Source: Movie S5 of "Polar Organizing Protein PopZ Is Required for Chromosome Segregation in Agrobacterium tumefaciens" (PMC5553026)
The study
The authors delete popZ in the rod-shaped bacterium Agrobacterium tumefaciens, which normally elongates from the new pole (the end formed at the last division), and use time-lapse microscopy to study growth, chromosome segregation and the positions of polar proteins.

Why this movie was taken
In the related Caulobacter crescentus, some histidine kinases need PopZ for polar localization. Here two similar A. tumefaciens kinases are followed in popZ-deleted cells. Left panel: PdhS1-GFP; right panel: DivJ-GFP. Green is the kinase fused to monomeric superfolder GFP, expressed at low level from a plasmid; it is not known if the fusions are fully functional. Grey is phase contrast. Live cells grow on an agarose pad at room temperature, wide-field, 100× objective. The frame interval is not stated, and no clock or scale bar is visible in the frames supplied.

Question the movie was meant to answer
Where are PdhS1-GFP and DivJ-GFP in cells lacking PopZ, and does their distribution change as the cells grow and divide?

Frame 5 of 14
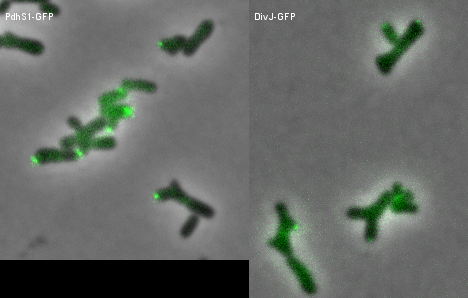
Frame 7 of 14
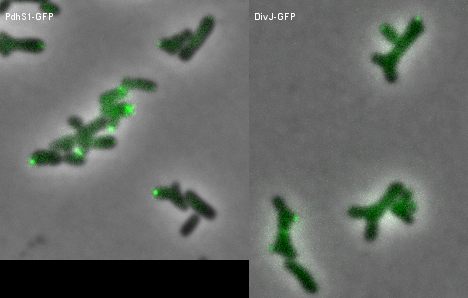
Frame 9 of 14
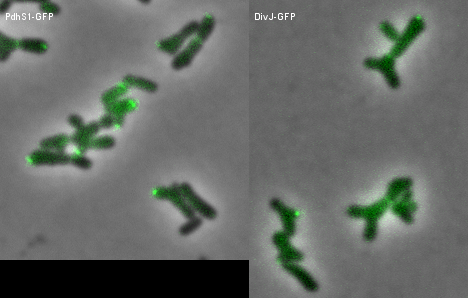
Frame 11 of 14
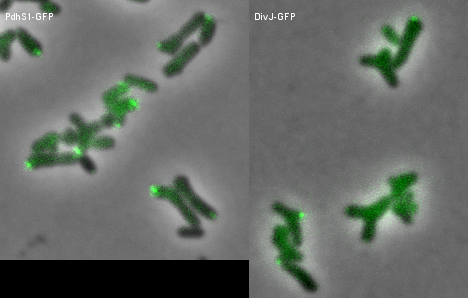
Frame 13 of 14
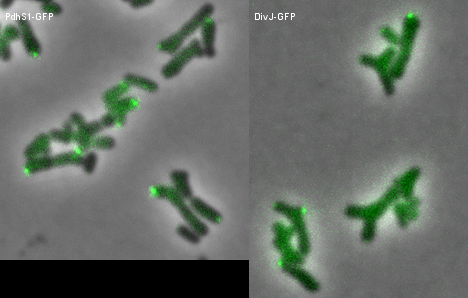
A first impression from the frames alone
Bare poles load PdhS1 shortly before their own cell divides, three times out of three. Frames show three bare tips gaining PdhS1: the edge cell at about frames 6-7 (waist at 8-9, divided by 10), the upper daughter at about 8-9 (divided by 10), and the lower sister at about 10-11 (divided by 13). Each gain comes a few frames before separation, and the outer product then keeps the focus. Inference: loading may be tied to a cell-cycle stage, perhaps when the former growing pole converts to a non-growing old pole, rather than being gradual filling with pole age. PopZ would then not be needed for that timing signal. The notes record the gains but not this shared order. Only three cells are seen, and a faint earlier focus could lie below detection.

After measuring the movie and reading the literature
Kinase fills old poles midway between divisions
In 3 of 3 dividing Agrobacterium cells followed without PopZ, the kinase PdhS1 gathers at the bare older end about 20-60 minutes before that cell visibly pinches, but 1 of 1 cell with PopZ does the same, the source paper already describes this behaviour, and the frames cannot tell a signal tied to division from simple time since birth.

The limit comes first: the test that would show a link to division, blocking division or following many cells with different cycle lengths, cannot be run here. Three cells with cycles of about six frames cannot separate 'before division' from 'after birth'.

Agrobacterium grows from the end made at the last division. One daughter inherits the mother's former growing end, which becomes a quiet old pole. The finding asks when such a bare pole gains the kinase PdhS1 in cells without PopZ.

The observation holds in 3 of 3 scored cells. With frames 20 min apart, tips brighten clearly from frames 6, 8 and 10; waists deepen at 9, 9 and 12; separation comes at 10, 10 and 13. An established focus is present throughout, and a non-growing cell's tip stays dark. Body signal is flat or falling while the focus rises in two cells; in the edge cell it rose first, then stayed flat. The focus continues to grow after division, as a ramp.

Several measurements weaken a division signal. Delay from birth is similar too: about four frames, three to four, and perhaps two in the edge cell, whose birth is cut off. A nearby border cell brightens diffusely at frames 5-6, so the edge cell's onset is the least secure. A bare sister scores near the onset limit at frames 10-11, though it never rises. For DivJ, a different kinase, one tip appears three to four frames before its waist jump, and another rises mainly at frames 11-14 with no completed division seen. Against pure ageing, the bare sister has not loaded 80 min after birth, and a DivJ rod that never divides stays bare to the end.

With PopZ present, 1 of 1 testable cell does the same: weak signal at frames 4-5, clear by 7, and division by eye at about 9. The waist measure did not catch that division.

The source paper states that PdhS1 and DivJ accumulate at old poles after PopZ leaves, that new foci form in the deletion, and that PopZ is not needed to start them. Figure 3D shows one of these three cells; Figure 6 draws the spot before the pre-divisional stage. An independent study reports that deleting popZ does not appear to affect conversion from growing to old pole.

What is seen is a ramp before division in three cells. Cause and mechanism are untested. Only the alignment to constriction in the mutant is added, so I score this as ordinary old-pole maturation, essentially in the source paper.

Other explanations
1. Division-linked signal (about 10%, not excluded). For: 3 of 3 loaders then divided; 2 of 2 measured PdhS1 tips that did not load, the non-growing cell and the bare sister, belong to cells that did not divide by the end. Against: fits a birth timer equally; no step at division. DivJ, another kinase: upper tip visible by f5-6 (75/45, 86/51), 3-4 frames before its waist jump at f9, dipping to 85/65 at f8; left branch tip rises mainly at f11-14 (102 to 175) in a piece for which I saw no completed division by f14.
2. A birth timer. For: similar delays of about 2-4 frames. Against: bare sister not loaded 4 frames after birth. For DivJ, one rod's tip stays near body level to f14 (47/38), about 8 or more frames after its apparent separation at f4-6 by eye, and it does not divide.
3. Growing-to-old-pole conversion is the trigger. For: the loading poles, where history is visible, are former growing ends. Against a prompt effect: in the upper cell conversion is about f4, focus f8.
4. Total kinase level, about 3%: not followed by body signal in 2 of 3; early edge-cell rise is a partial exception.
5. Focus, illumination or display change, about 2% for all three: onsets differ (f6, f8, f10) and an established focus is present throughout; more possible for the edge cell's onset because a nearby border cell also brightens at f5-6.

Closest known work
Nearest: PMC5553026 (source, opened): same kinase, pole and order with PopZ; new foci without PopZ. Left as new: only the alignment of 3 foci to waist and separation in the deletion.
PMC5686542 (opened, passages): independent popZ deletion; says it 'does not appear to affect the transition from growth pole to old pole'. Same conclusion on pole conversion; no PdhS1 timing in the passages returned.
PMC7003649 (opened, passages): summarises DivJ and PdhS1 at the old pole in Agrobacterium, with PdhS in Brucella and CbrA in Sinorhizobium; no PdhS1 onset timing in those passages.
PMC3577659 (opened, passages): pdhS1 deletion phenocopies pleC and divK deletions, with division defects; no PdhS1 localization in those passages.
PMC3236019 (opened, passages): Brucella PdhS as old-pole marker; another species.

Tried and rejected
An automatic tip finder jumped to neighbouring cells (upper f12-14, lower f1-3), so hand-set tips were used in a check. A noise-scaled score alone was unreliable (bare sister z 3.9; lower-cell axis near neighbours), so raw peaks and body medians are given. DivJ tips gave only loose timing. The top-left border cell brightened diffusely, with no distinct polar focus, so it was not counted as a loading pole. The dense PdhS1 colony was viewed but not scored because cells overlap and already carry foci; 3 of 3 is therefore not a census of the field.

